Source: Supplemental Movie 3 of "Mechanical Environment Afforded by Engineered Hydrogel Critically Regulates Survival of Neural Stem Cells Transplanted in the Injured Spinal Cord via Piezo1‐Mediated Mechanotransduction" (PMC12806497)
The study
The authors transplant neural stem cells (NSCs) with an injectable hydrogel into the injured rat spinal cord, and grow NSCs in culture on gels of defined stiffness to ask whether the mechanical environment affects the cells.

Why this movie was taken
It is one of a set comparing calcium signals in NSCs on different substrates. NSCs from embryonic day 14 rat spinal cord were plated as single cells on a poly-D-lysine-coated polyacrylamide gel of 25 kPa (a stiff substrate in this set) and cultured for 24 h. They were loaded with the calcium dye Fluo-4 AM (green, brighter when intracellular calcium rises). No drug is listed for this movie. Single-panel laser scanning confocal view; the method gives one image per second for 1 min. No clock is printed. Scale bar 20 µm. The file opens with a title card; the white arrowhead is not explained in the text.

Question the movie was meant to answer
What does intracellular calcium do over time in unstimulated NSCs on this substrate, and does it differ between cells?

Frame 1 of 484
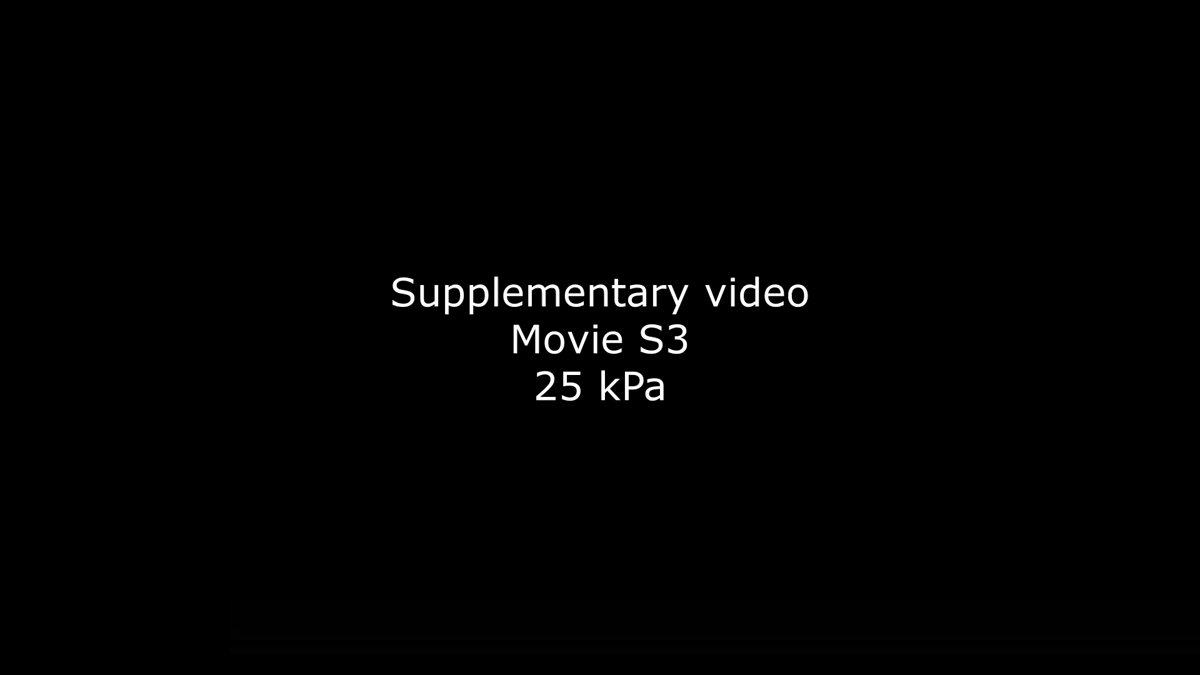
The system is a culture of neural stem cells from embryonic day 14 rat spinal cord, a stage when many progenitors are still dividing and others are committing to neuronal or glial fates. Each cell normally keeps cytosolic calcium near 100 nM, thousands of times below the level outside, by pumping it out across the plasma membrane and into the endoplasmic reticulum. Brief openings of membrane channels or of store channels such as IP3 receptors let calcium rise, and the pumps then restore the baseline within seconds to tens of seconds. In other neural progenitors, such spontaneous transients influence proliferation and differentiation.

A 25 kPa gel is far stiffer than rat spinal cord, about 0.42 kPa in grey and 0.18 kPa in white matter by atomic force microscopy (PMC5364386). Cells pulling on it should build more traction, and in human neural stem cells traction opens the stretch-activated channel Piezo1 in local flickers (PMC6685976). Whether that happens here is a guess, and average membrane tension need not follow: in neurons and fibroblasts it did not depend on gel stiffness (PMC9887938). Fluo-4 will report calcium in each unstimulated cell, although resting brightness also depends on dye loading and cell thickness, so changes within a cell will be the safer evidence.

This frame is only the title card naming the 25 kPa condition; no cell is visible, so the calcium state is still unknown.

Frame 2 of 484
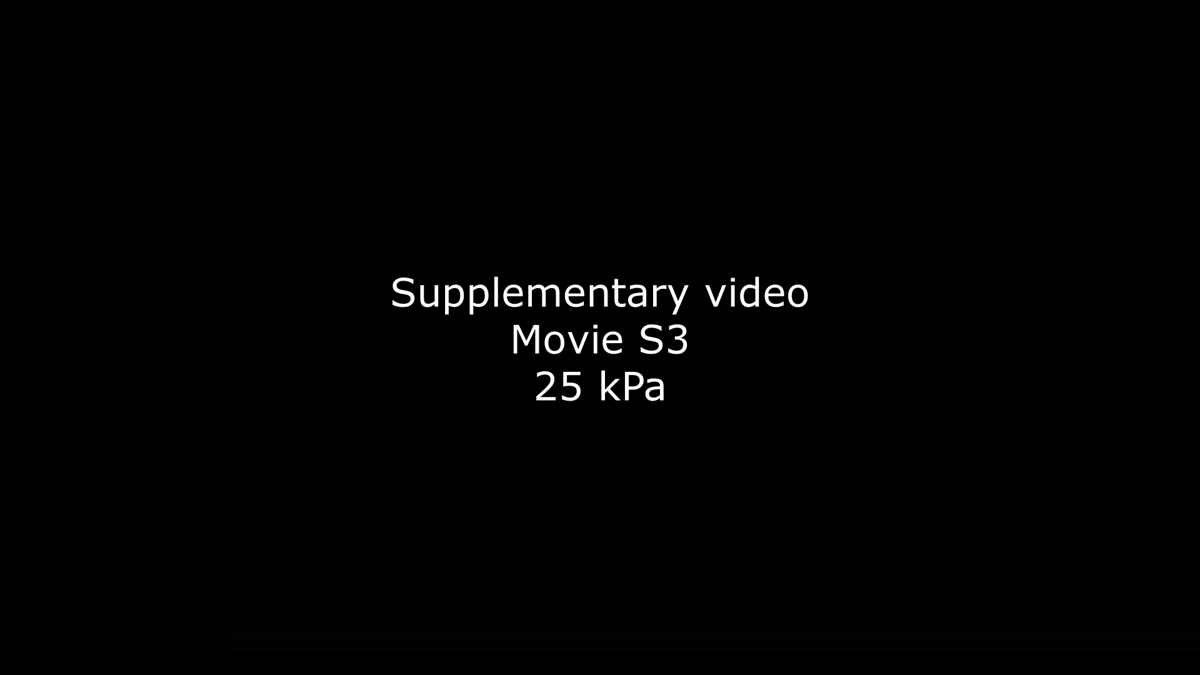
The neural stem cells are still out of view, because the file remains on its title card for the 25 kPa gel, so this interval says nothing about their calcium. The absence of Fluo-4 signal here is not a sign of quiet cells; recording has simply not begun to play, and no baseline can be set yet.

One caution for what follows: the file holds 484 frames, while the method describes one image per second for a minute, so each acquired image is probably repeated several times in the file. If so, calcium in the cells will seem to hold still and then step, and only a rise or fall that lasts across several of those steps should be read as channels opening or pumps clearing calcium.

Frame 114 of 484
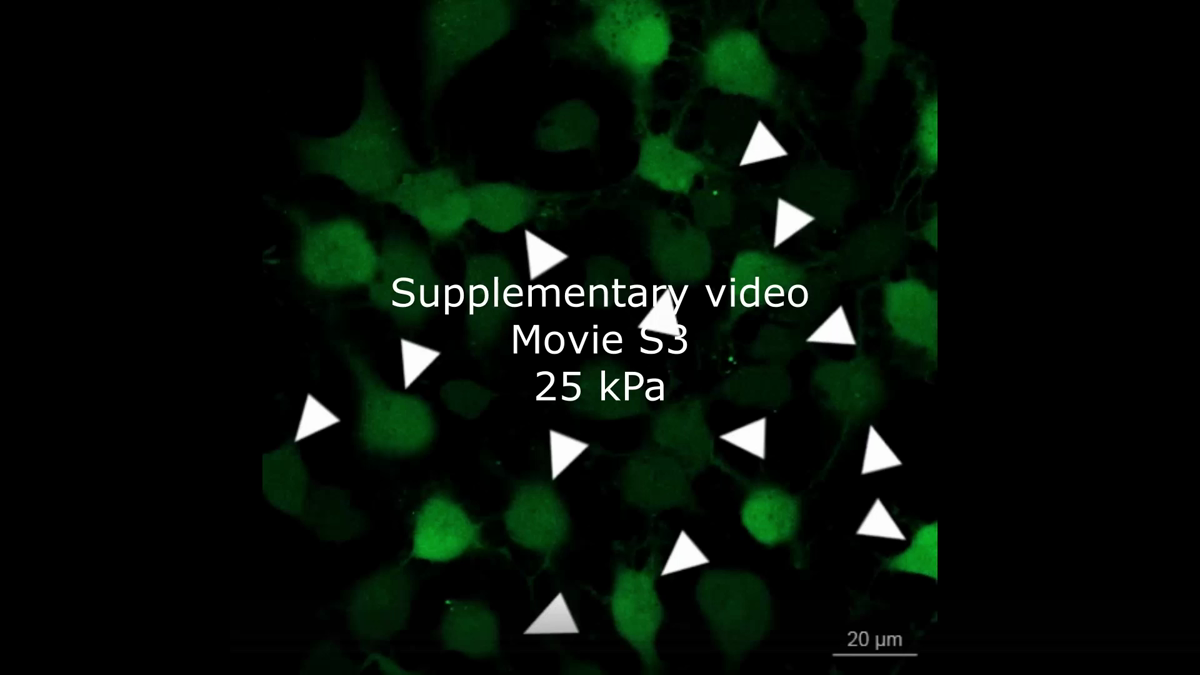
The neural stem cells come into view holding very different Fluo-4 levels: a few rounded bodies shine strongly while immediate neighbours are barely above background. This could mean some cells are at higher cytosolic calcium, but one image cannot separate that from uneven dye uptake, de-esterification or cell thickness in the optical section. With only the title card before it, no rise or fall can be claimed yet, so this serves as a provisional baseline.

The cells are crowded: bodies roughly 10–20 µm across lie close together, some touching, and several have extended thin processes toward neighbours. A day after plating as single cells, they have attached and begun to polarise. Contacts could let calcium signals spread through gap junctions, as in other neural progenitors, but bright cells lie beside dim ones, so calcium is not obviously uniform across the group. The unexplained arrowheads probably mark cells whose calcium changes later.

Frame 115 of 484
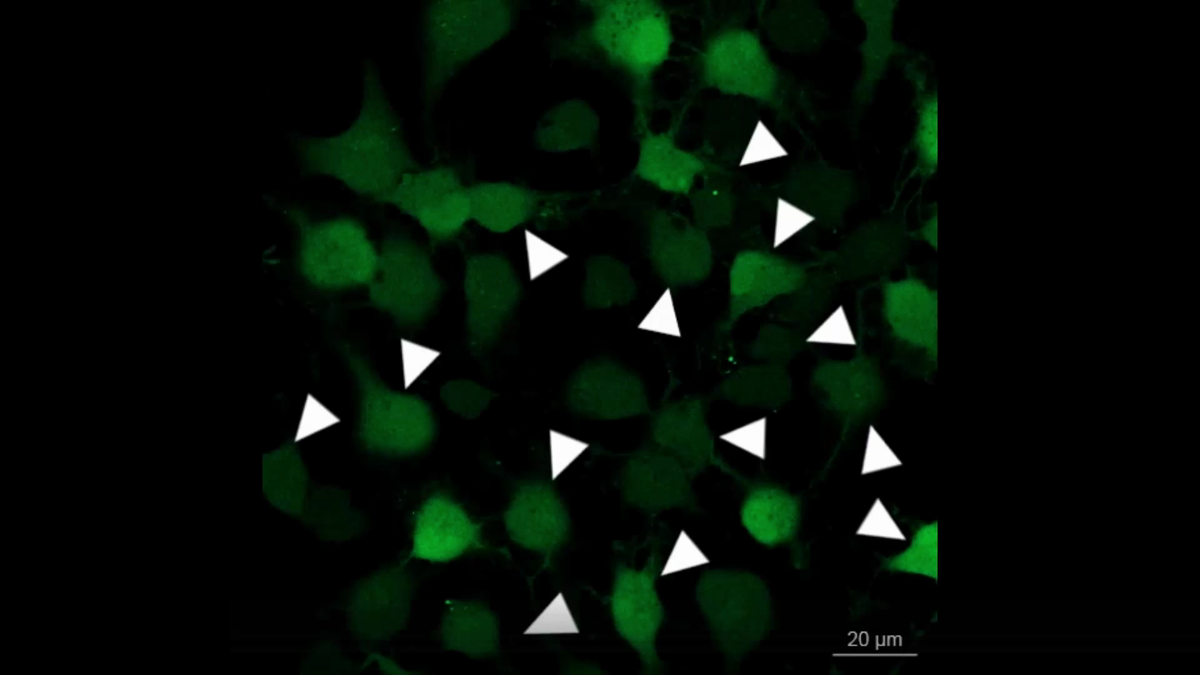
The neural stem cells show no calcium change over this step: each cell visible in both frames keeps the same Fluo-4 level, and the only difference is that the title has cleared. The interval is a small fraction of the recording, probably a repeat of the same acquired image, so this steadiness does not show that the cells are silent.

The unobstructed cells give a better baseline. Several central bodies, now seen whole, hold weak, fairly even Fluo-4 signal, with no local hot spot or wave front. Their low signal fits resting calcium kept down by membrane and endoplasmic reticulum pumps, though poor dye loading or a body partly out of focus would look the same.

Arrowheads point to dim and moderately bright cells as well as a bright one at the edge, while some of the brightest bodies are unmarked. The authors therefore probably chose cells by how their calcium changes, not by resting brightness, which later frames can test.

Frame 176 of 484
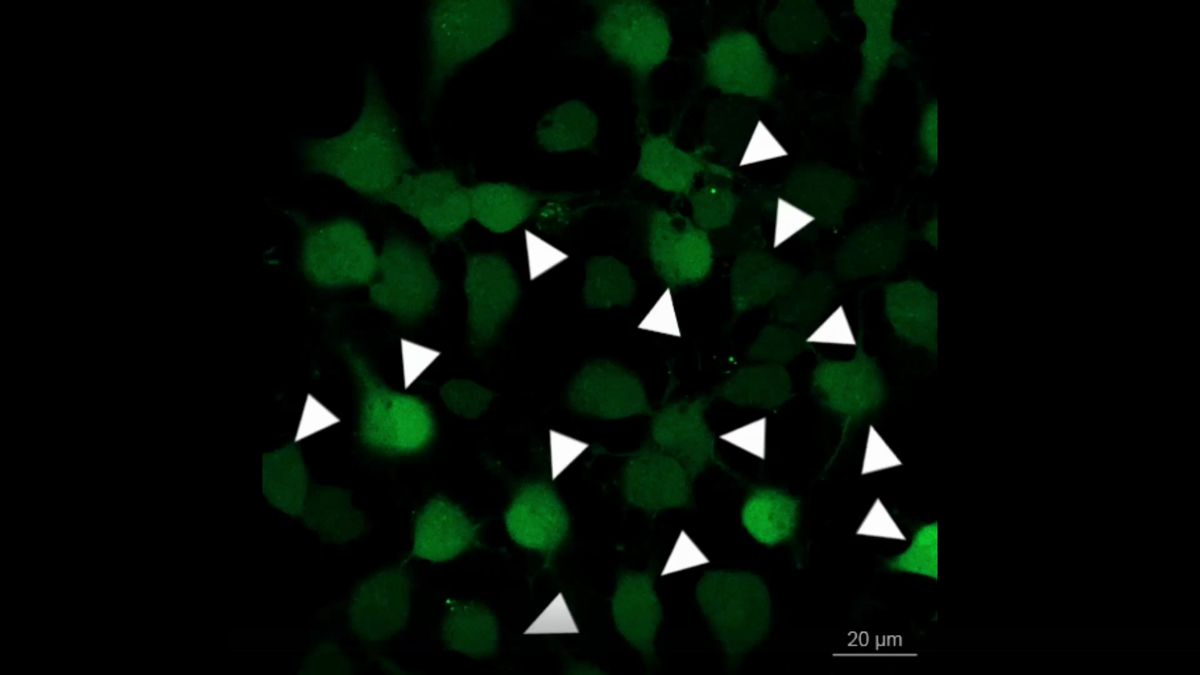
Individual neural stem cells are now producing spontaneous calcium transients with different timings and shapes. A small marked cell beside the triangular one more than doubles its Fluo-4 signal between two successive images, dims, rises again and falls, so one cell can open its channels twice. A marked stellate cell near the centre doubles more gradually and then decays, while a marked spindle-shaped cell rises by about a fifth before losing half its signal. Three other marked cells, 40–80 µm apart and not touching, first ramp slowly and then all jump in the same image; the upper central one peaks at three times its starting level. It and one of the others partly recover, while the one with the long process stays high. A shared diffusible trigger could explain this coincidence, but so could chance.

The marked triangular cell only declines, to about a third, and a very bright unmarked cell at the field margin loses over two fifths, so both were probably already recovering. Cells falling at an even pace through the three-cell jump argue against a gap in the recording there.

Each acquired image lasts six file frames, so the interval spans about ten seconds if these are consecutive one-second images, longer if some were left out. Dim cells touching responders only creep upward and no front crosses the group, so strong gap-junction spread looks unlikely. Whether calcium comes from stores, voltage-gated channels or Piezo1 cannot be told.

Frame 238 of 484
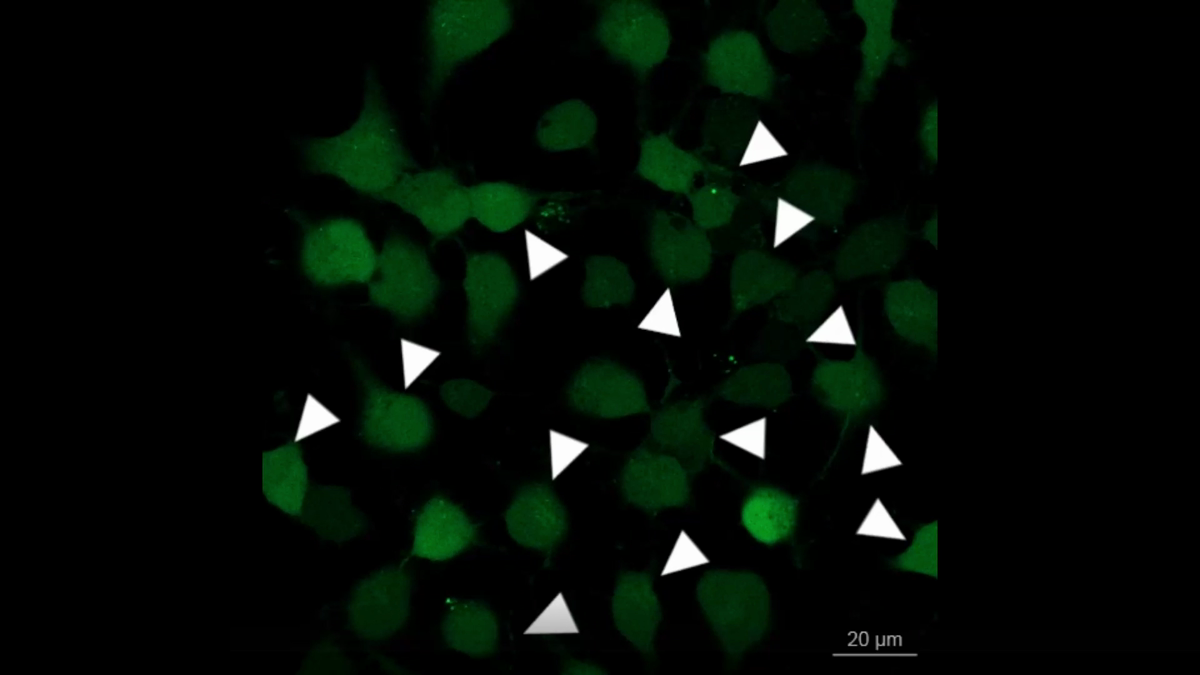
The neural stem cells are mostly in the recovery phase of their calcium transients, with pumps returning cytosolic calcium toward rest. The marked cell with the long process, which had stayed high, now loses nearly half its Fluo-4 signal, its process dimming with the soma. The nearby marked round cell and the upper central cell fall back to about their starting levels, and the marked cell at the field edge also fades by nearly half. The stellate and small first responders sink further, the small one below its own starting level and almost to background. Such smooth decay, over ten image steps or at least ten seconds, fits plasma-membrane and endoplasmic reticulum pumps outpacing a dwindling influx or release, though Fluo-4 itself binds calcium and may slow the fall.

Against this trend, a marked cell at the opposite edge gains signal gradually, by about three quarters, and is brightest at the end; slower entry or release is possible. Its dim touching neighbour stays dim, again arguing against strong coupling. A marked cell in a touching pair shows a small second rise of about a fifth and partly recovers, without its partner sharing it, so new weak events still start. The bright unmarked round cell holds nearly steady, so general bleaching does not explain the declines.

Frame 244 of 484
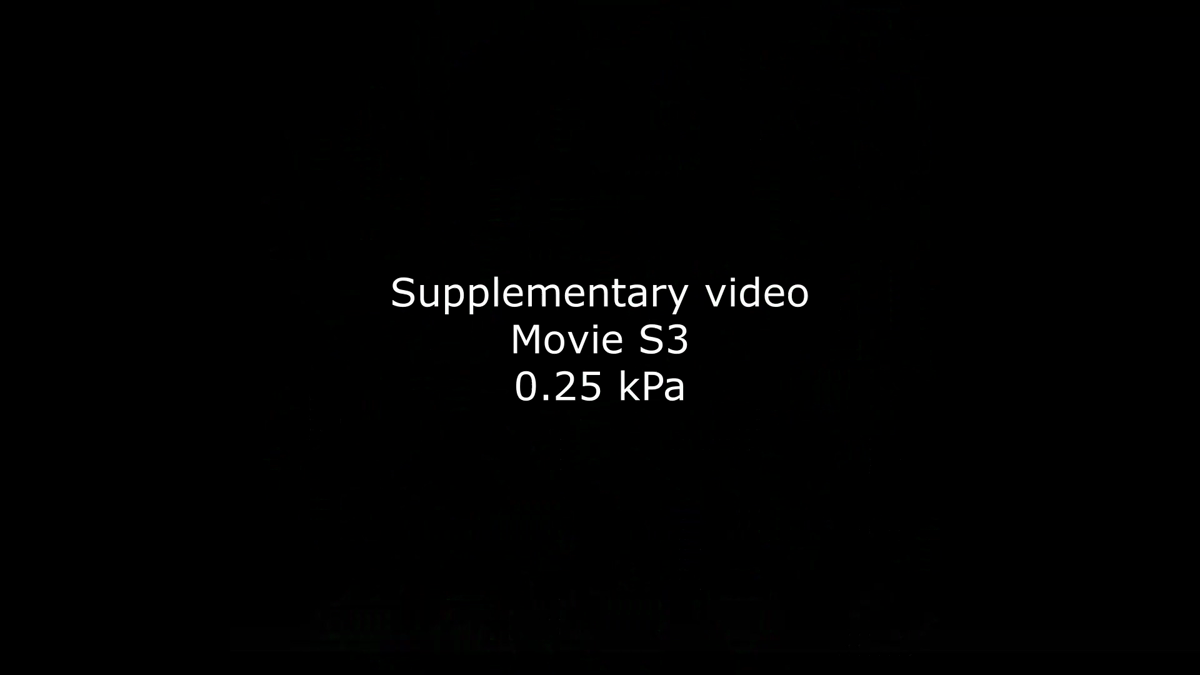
The stiff-gel cells leave the movie here, and the new title card announces a second condition, neural stem cells on 0.25 kPa. Their Fluo-4 levels do not change before the cut: most responders have recovered or dimmed, while the late-rising marked cell at the edge is still high. The loss of signal is therefore a change of recording and not calcium clearance.

The 25 kPa stretch holds only about 22 different images. If they are consecutive one-second images, it lasts about 22 seconds, and the stronger transients lost half their rise in roughly four to seven seconds, ordinary for pump-driven recovery. If a full minute was thinned to 22 images, those times become about ten to twenty seconds, and residual influx or store release would be more likely. The movie does not say which.

A 0.25 kPa gel is a hundred times softer, within the range measured for rat spinal cord (PMC5364386). Cells there should build less traction, so if traction-gated Piezo1 drives the transients they should become rarer or smaller; store-driven or voltage-gated activity might persist. No soft-gel cell is visible yet, and resting brightness between the two fields will not be a safe comparison.

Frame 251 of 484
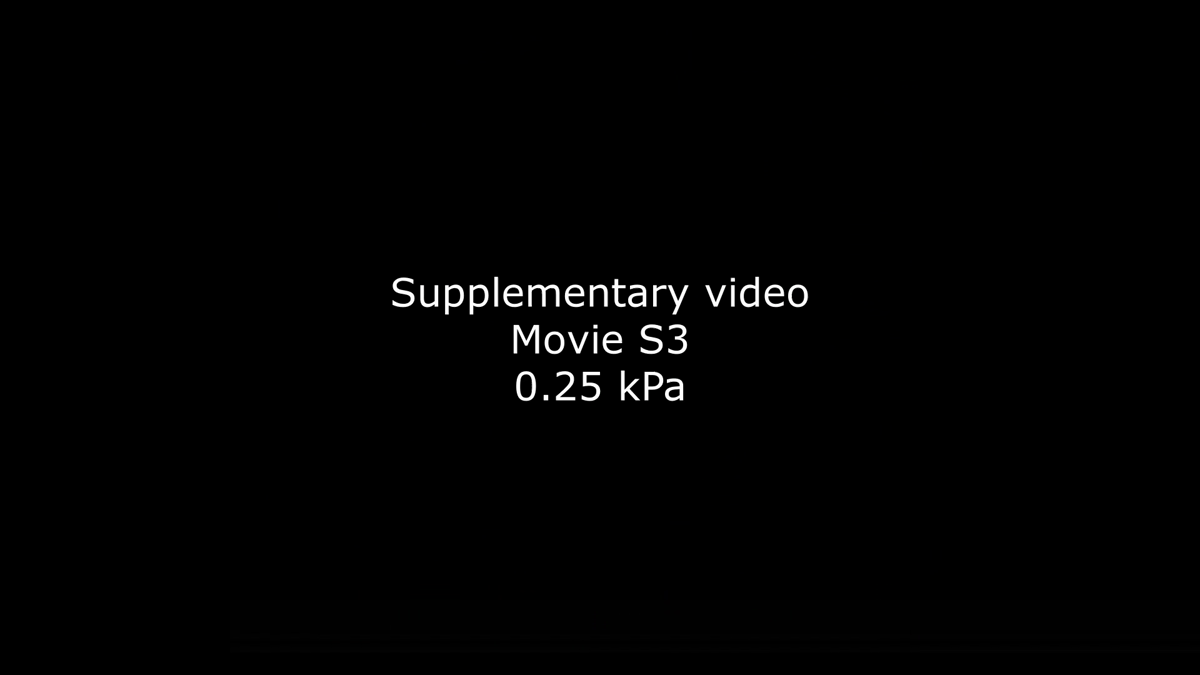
The neural stem cells on the 0.25 kPa gel are still out of view behind the title card, so this interval says nothing about their calcium. The dark field is not evidence that a soft substrate silences them, and the faint residue left after the cut is compression, not Fluo-4 signal.

The stiff-gel record does limit what the coming comparison can show. Its 22 or so images caught one transient in most responders and two in only a couple of cells, so event frequency per cell is poorly sampled whatever the true time scale. The share of cells that respond, and how far each rises above its own baseline, will therefore tell more. Fewer or smaller rises on the soft gel would fit weaker traction-dependent entry, for example through Piezo1, but would not prove it, because stiffness can also alter cell spreading, dye loading and differentiation.

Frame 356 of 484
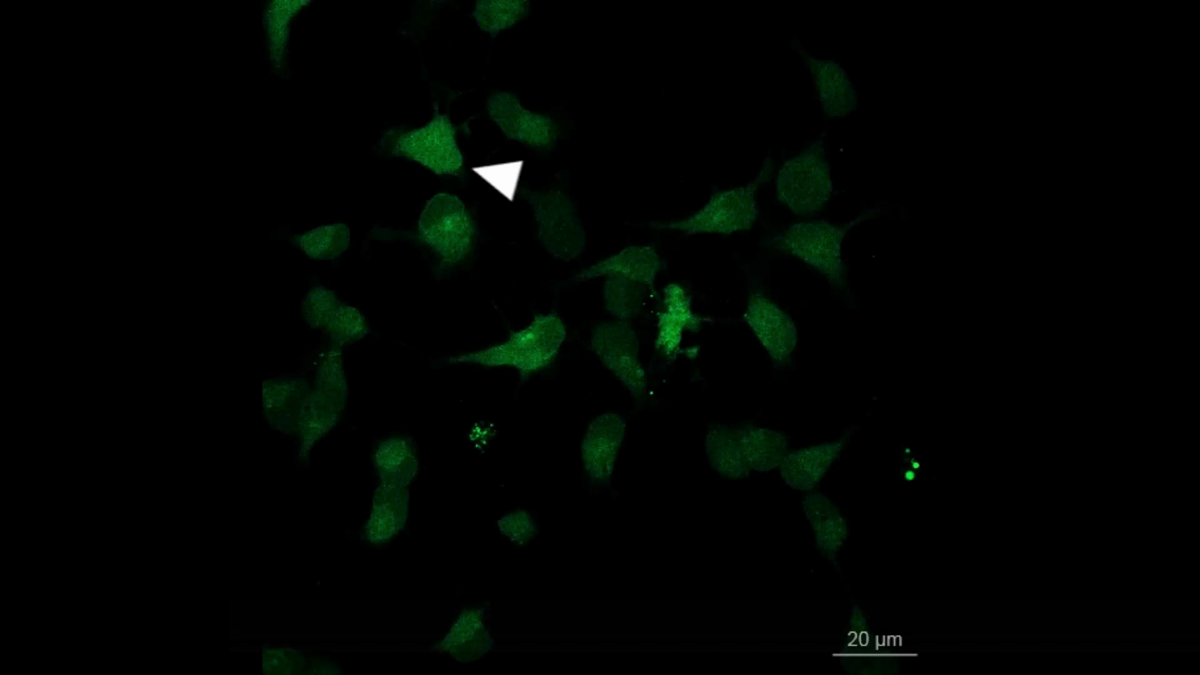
The neural stem cells on the 0.25 kPa gel are now visible, most of them holding modest Fluo-4 signal spread through the soma, with a narrower range between intact cells than on the stiff gel. That would fit most cells sitting near resting calcium, but this is the first soft-gel image I have, so no transient can be claimed or excluded.

Softness has not stopped attachment or polarisation: several cells are triangular or spindle-shaped with tapering processes, so both gels support adhesion, probably helped by poly-D-lysine. Two cells carry a brighter spot inside the soma, which could be dye trapped in organelles beside the nucleus rather than local calcium release. The ragged, granular bright body near the centre is probably a dying cell or its remains, and should not count as active.

Only one cell is marked here, against several before. If arrowheads mark responders, the authors found fewer on soft gel, in line with weaker tension-driven entry, but later frames must show it.

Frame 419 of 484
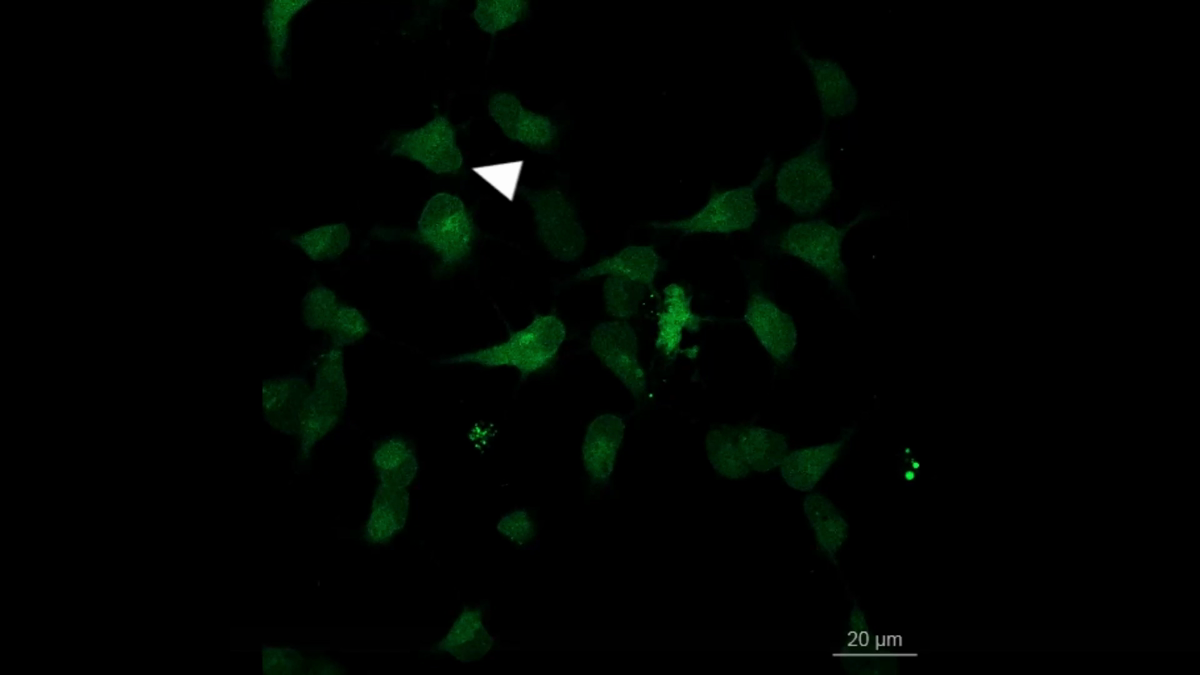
The marked neural stem cell on the soft gel is finishing a calcium transient while its neighbours stay at a steady level. Its Fluo-4 signal falls by about a third over roughly the first third of the interval, four image steps, then levels off about two fifths below its first value, within the range of surrounding cells. That is about four seconds if the images are consecutive, or some ten if a full minute was thinned. The slowing fits plasma-membrane and endoplasmic reticulum pumps bringing calcium back to a resting set point. The rise is not seen, so its trigger and peak are unknown. Steady neighbours argue against bleaching, and small changes in where signal lies within a few cells could be slight focus drift.

The bright spots inside two cells persist throughout, favouring dye held in perinuclear organelles over local release. The granular body also holds steady, as expected of a dead or dying cell.

One recovering cell, against several that rose on the stiff gel over a similar stretch, fits weaker traction-dependent entry, but a single field per gel cannot establish it. If its decline is the tail of a transient, a soft substrate does not abolish spontaneous activity.

